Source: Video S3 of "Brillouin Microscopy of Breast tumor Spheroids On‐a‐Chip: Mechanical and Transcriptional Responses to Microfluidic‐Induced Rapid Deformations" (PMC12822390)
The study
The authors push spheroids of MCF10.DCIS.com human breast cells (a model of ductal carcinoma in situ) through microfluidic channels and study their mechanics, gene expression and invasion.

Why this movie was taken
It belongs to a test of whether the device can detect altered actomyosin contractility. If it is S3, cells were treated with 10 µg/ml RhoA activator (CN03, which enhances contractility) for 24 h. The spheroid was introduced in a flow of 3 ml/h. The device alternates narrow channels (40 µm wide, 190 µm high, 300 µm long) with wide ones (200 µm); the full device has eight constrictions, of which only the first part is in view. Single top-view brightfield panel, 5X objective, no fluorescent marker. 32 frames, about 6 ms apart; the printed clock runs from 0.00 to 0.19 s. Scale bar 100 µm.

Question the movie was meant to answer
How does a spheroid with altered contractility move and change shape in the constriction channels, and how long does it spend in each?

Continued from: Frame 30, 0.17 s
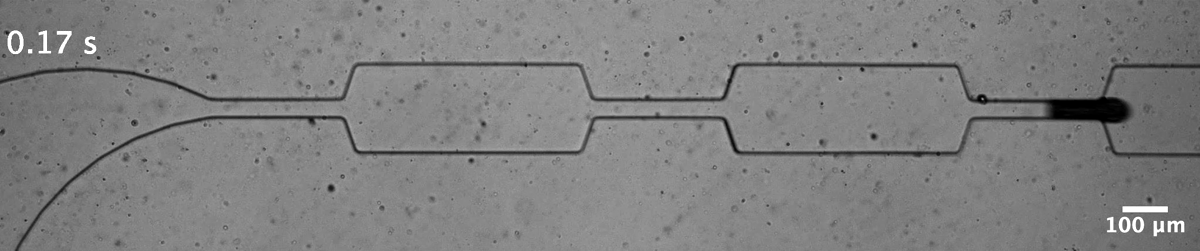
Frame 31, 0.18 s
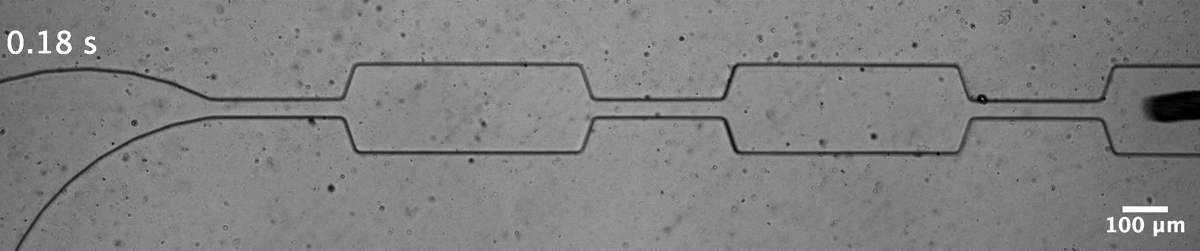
The spheroid has left the third constriction and is recoiling along its visible body, with early recovery much like that after the second squeeze. Within about 6 ms its formerly confined part widens from 40 µm to about 65 µm, while its rear, freed last, is about 56 µm wide. Matching values after the second exit were about 66 and 57 µm, so the third squeeze has added little lasting change to this early recoil. Stored tension in cortices and junctions remains the likely driver, but the front is out of view, so shortening cannot be checked.

The rear advances about 225 µm, averaging roughly 38 mm/s, partly because it is also pulled forward as the tissue shortens. This is within the speed of the faster midline flow, so it needs no release of upstream pressure. Passage took roughly 30 ms, like the second and far below the first's 90 ms, supporting one main change at first entry.

The tissue tilts and one flank is slightly indented, probably from uneven shear or relaxation. The small body at the outlet corner was there before the spheroid arrived, so it is not a shed cell.

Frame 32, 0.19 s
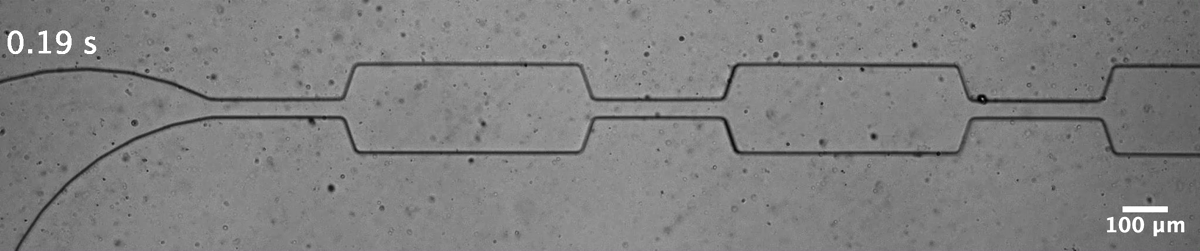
The spheroid has been carried out of view down the third chamber, so its third recovery and later squeezes cannot be followed. Its rear moved at least 120 µm in about 6 ms, above 20 mm/s, consistent with free drift in the flow.

The tissue leaves nothing recognisable behind. The marks now visible in the emptied chamber were all there before it arrived, so no shed cell or fragment is seen, and adhesions held the bulk together.

Overall, the tissue behaves viscoelastically: about 90 ms for the first passage, mostly slow entry, then roughly 30 ms for each of the next two, with rapid but incomplete recoil between them. Retained elongation probably explains most of the change, though softening or changing pressure could contribute. Whether RhoA activation altered these times requires size-matched untreated and ROCK-inhibited spheroids; this movie alone cannot show it.

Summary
The spheroid behaves as a cohesive, viscoelastic tissue driven by flow. Cell cortices and junctions probably store elastic energy, while cell deformation or sliding dissipates it. It drifted in about 115-120 µm wide, jammed at the first mouth at 0.01-0.02 s, yielded quickly, then crept at about 1-2 mm/s. Specks downstream slowed to about 2% of their earlier speed by 0.05 s, so the tissue nearly sealed the channel, probably by bulging vertically while upstream pressure rose. Entry accelerated as its wide rear narrowed, finishing near 0.08 s as a 40 µm wide, roughly 190 µm long plug. This suggests that squeezing the rear was the main brake.

On release at about 0.10 s, its middle widened to about 68 µm within roughly 6 ms and then to nearly 90 µm, too quickly for substantial myosin remodelling. Length fell only to about 170-180 µm, so lost height probably supplied much of the widening. After only 15-20 ms in the chamber it re-entered still elongated (0.11 s), left the second constriction at 0.14 s, entered the third at 0.15 s, and left it by 0.18 s, recoiling each time. By 0.19 s it had gone from view, with no shed cell seen.

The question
Partly answered. The movie shows motion, shape and residence times clearly, but not the effect of altered contractility. From wall contact to exit, the first passage took about 90 ms (0.01-0.10 s), some 70 ms of it entry; the second (0.11-0.14 s) and third (0.15-0.18 s) took roughly 30 ms each. The 0.08 s frame shows the fully confined plug, and the 0.11 and 0.15 s frames show re-entry while still elongated. Timing is good to about 6 ms, and blur limits length measurements.

Two sister recordings in the same kind of device, one with a spheroid of similar size and one slightly smaller, took about 0.8 s and at least 1.5 s for the first passage, so this spheroid is the fastest of the three. That is not what simple stiffening by RhoA would predict. The paper's file numbers do not follow its video numbers, so the treatment of each recording is unknown, and each shows one spheroid. Replicated, size-matched untreated, CN03-treated and ROCK-inhibited spheroids with known labels are needed.

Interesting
First, passage time drops once, after the first squeeze, and then levels off. The drop is clear; its cause is not. Retained elongation is likely. In one sister recording the spheroid also sped through its second constriction, but then turned broadside, met the third mouth about 124 µm wide and needed about 0.9 s, so its width on arrival matters more than lasting softening there. Here, speeds in the chambers stayed within the flow speed seen before the jam, so no pressure surge is evident. Lengthening the chambers, while recording pressure and repeating with many spheroids, would test this.

Second, early recoil recurs at each exit, yet later widening in the second chamber was smaller (about 75 versus 90 µm). Fast elasticity may persist while slower recovery is lost. Confidence is low, because height and rotation are hidden. Full rounding is probably far slower: in the paper's recording of a deformed spheroid held in a trap, the long-to-short axis ratio fell from about 1.4 to 1.2 in the first half minute and to 1.1 over two minutes. Side-view imaging, with myosin inhibition or E-cadherin blocking, would test this.

Third, the internal pattern travels unchanged within each plug and partly survives from the first constriction to the second, so many cells probably kept their relative places. I am fairly sure of the first and moderately sure of the second. Its streaked look is partly motion blur, so it is poor evidence for stretched cells. Membrane and nuclear labels with fast volumetric imaging could show whether cells stretch or exchange neighbours.

